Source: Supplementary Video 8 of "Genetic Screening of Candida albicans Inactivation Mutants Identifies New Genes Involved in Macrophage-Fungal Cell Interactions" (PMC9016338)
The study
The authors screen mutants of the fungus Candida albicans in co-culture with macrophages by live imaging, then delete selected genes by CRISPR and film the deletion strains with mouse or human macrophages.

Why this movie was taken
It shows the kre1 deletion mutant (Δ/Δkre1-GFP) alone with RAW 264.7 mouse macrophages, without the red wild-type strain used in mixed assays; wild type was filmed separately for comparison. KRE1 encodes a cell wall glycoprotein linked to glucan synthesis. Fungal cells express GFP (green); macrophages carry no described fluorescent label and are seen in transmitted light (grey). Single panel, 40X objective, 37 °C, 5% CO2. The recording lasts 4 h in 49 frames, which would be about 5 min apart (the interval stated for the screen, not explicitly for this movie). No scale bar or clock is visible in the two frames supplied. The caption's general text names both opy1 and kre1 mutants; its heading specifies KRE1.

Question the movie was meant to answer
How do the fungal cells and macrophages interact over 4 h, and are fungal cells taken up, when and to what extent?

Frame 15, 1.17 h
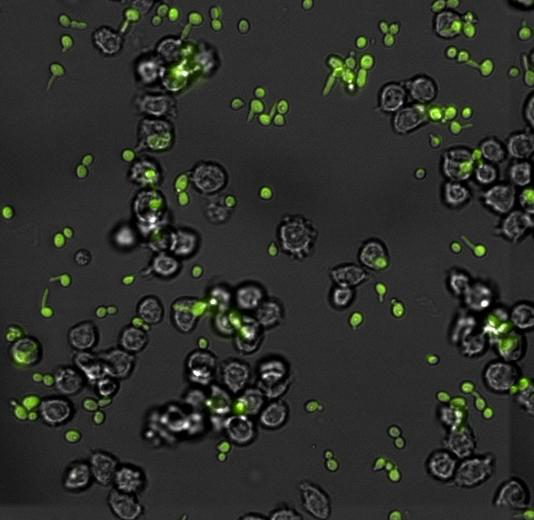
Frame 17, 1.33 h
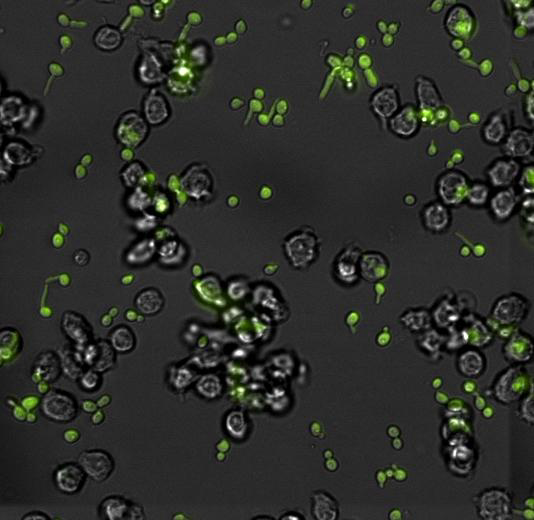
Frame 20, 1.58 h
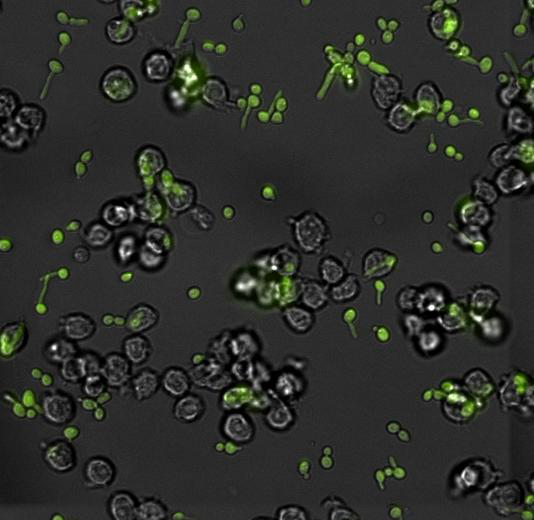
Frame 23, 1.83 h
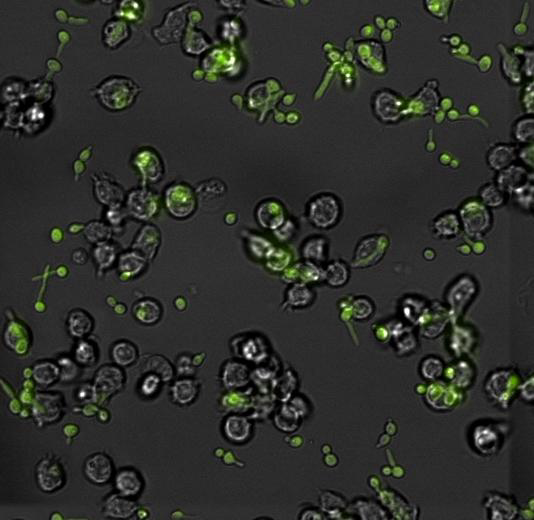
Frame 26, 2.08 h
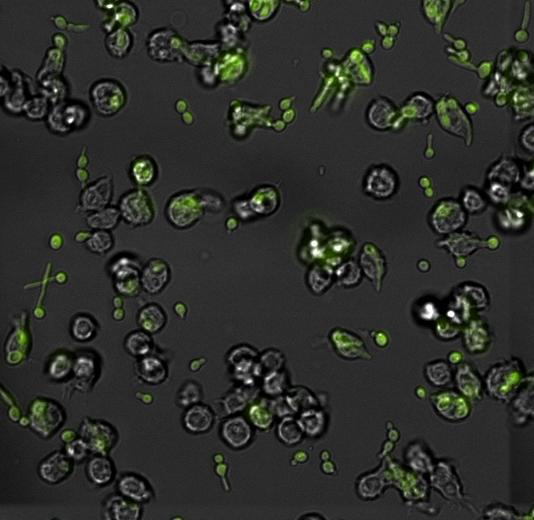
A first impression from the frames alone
A pale, granular, ghost-like body stays beside one fungus-laden macrophage for nearly 3 h without being taken up. Seen: a low-contrast, mottled body about macrophage-sized, lacking the dark rim of its neighbours, is clear by frame 15. It touches or closely trails what appears to be the same macrophage in nearly every sampled frame to the end, following as that macrophage moves and changing from round to oblong. It carries no clear GFP, and the notes never mention it. Inference: it could be a lysed macrophage ghost, which would make it a candidate for early macrophage death, or a very flat living cell. If it is a corpse, a phagocyte full of fungus is holding it but failing to clear it, as if efferocytosis were stalled. Its appearance between sampled frames 14 and 15 could mean sudden loss of contrast on lysis, or arrival from the pile beside it.

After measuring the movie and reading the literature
Pale dead-looking cell clings to macrophages, never eaten
In one film, a faint, probably dead cell stays against living immune cells for hours without visibly being swallowed; similar bodies appear in all four other films opened, with and without the mutant, so it says little about the fungus.

What is missing comes first: no death dye, no macrophage-only film and no finer sampling exist here, so death and its cause are untested. The case is one body in one film.

The body is real. From frame 15 to about frame 43 a mottled remnant without the dark rim of its neighbours stays against one macrophage, centres 21-36 px apart, and is not visibly engulfed. A thin ring, like a balloon of membrane, shows on it in several frames.

Its history differs from the first reader's. A ringed body of the same kind already sits on the macrophage pile from frames 4-5, is mostly hidden in frames 13-14, then appears beside the passing macrophage; the link across the gap is inferred. That macrophage had no clear GFP at first contact and gained it by frame 19. After frame 43 the body lies between other macrophages.

I favour a lysed macrophage that sticks passively (about 75%). Similar bodies are present by frame 1 or 2 in 4 of 4 other movies, two of them wild type only. In Video 7 one stays beside macrophages full of wild-type fungus for about frames 16-40. In Videos 5 and 6 pale bodies are redder than live macrophages in 3 of 3 frames measured, in small, hand-picked samples. Cells were trypsinised, centrifuged and trypan-blue counted, and that dye makes dead cells dim and diffuse.

Several results go against it. The body cannot be found in frames 1-3, so whether it died before filming (45%) or within the first 0.33 h (30%) is open. In frames 5-9 it has high contrast, and its interior texture later matches that of live macrophages, leaving the absent rim and the ring as the evidence. Some pale bodies in Video 6 have dark rims or little red. In Video 9 many live-looking cells lose their rims as focus changes. A living or poorly focused cell keeps about 20%.

Stalled corpse clearance is weakly supported (about 5%): contact preceded loading, later neighbours did not eat the body either, and no fungus-free film exists. Macrophages usually eat pyroptotic and necroptotic cells well, so non-uptake is a little unexpected, but one body cannot show a block.

The paper shows this movie in Supplementary Figure 2 and plots only fungal uptake; its other figures viewed do the same or show fungal shape. The likely answer is ordinary culture debris.

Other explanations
1. Death during the film, within 0.33 h (a case of the corpse reading, about 30%). For: only ordinary-contrast cells in that place in frame 3, pale body in frame 4, ring in frame 5. Against: crowding hides individuals; no GFP in the body; such bodies exist by frame 1-2 in 4 of 4 other films. A Candida trigger is untested.
2. Flat, out-of-focus or otherwise living cell: about 20%. For: interior texture equals that of live cells; outline keeps changing; Video 9 shows focus can remove rims. Against: neighbours in the same frames keep dark rims, and no independent crawling is evident.
3. Stalled corpse clearance because the host is full of fungus: about 5%. For: no visible uptake in about 2.3 h. Against: host without clear GFP at first contact; later neighbours did not take it up either. No fungus-free comparison exists, and N = 1.
4. Duplicated frames or stage drift: not supported.

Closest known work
Nearest: PMC6980413 (opened, passages): dead Jurkat cells become dim, diffuse, propidium-iodide-positive objects with trypan blue. Same: dim dead cells. Differs: no macrophages, no prolonged contact, no red autofluorescence at their exposure. What is left as new is one instance of hours-long contact without visible uptake.
PMC6796833 (opened): macrophages take up necroptotic and pyroptotic cells more efficiently than apoptotic ones over 4 h; non-professional cells take up heat-killed cells poorly, while bone-marrow macrophages take them up about as well as apoptotic cells; in L929 fibroblasts two live cells can tear a corpse apart. This makes non-uptake here less expected. Differs: no fungus.
PMC5682879 (opened, passages): pyroptotic macrophages stop moving and swell as rounded membrane extrusions, then lyse. Same: balloon form. Differs: toxin trigger, dye used.
PMC9789999 (opened, passages): Wdfy3 loss impairs uptake but not binding of apoptotic cells. Differs: genetic.
PMC4888881 (opened, one passage): live imaging of Candida-induced macrophage death; that passage is silent on clearance.
PMC4072798, PMC6106084 (not opened, abstracts): Candida-induced pyroptosis.

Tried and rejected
Sudden onset at frames 14-15: rejected, a ringed body is there from frames 4-5. One host to frame 49: rejected. Duplicated frames or drift: not found. A kre1-only effect: not supported, wild-type films have such bodies. Interior texture as a death marker: failed, same as live cells. A second small pale body near (87,258) stays put in frames 5-23 and is lost among macrophages by frame 26; uptake of it is not excluded. No automated ghost count. Trypan blue as the source of the red tint: not testable.
Withdrawn from my first report: that macrophages eat heat-killed cells less readily (true in a check for non-professional cells, not for bone-marrow macrophages), and that the pre-filming death was about 80% likely.

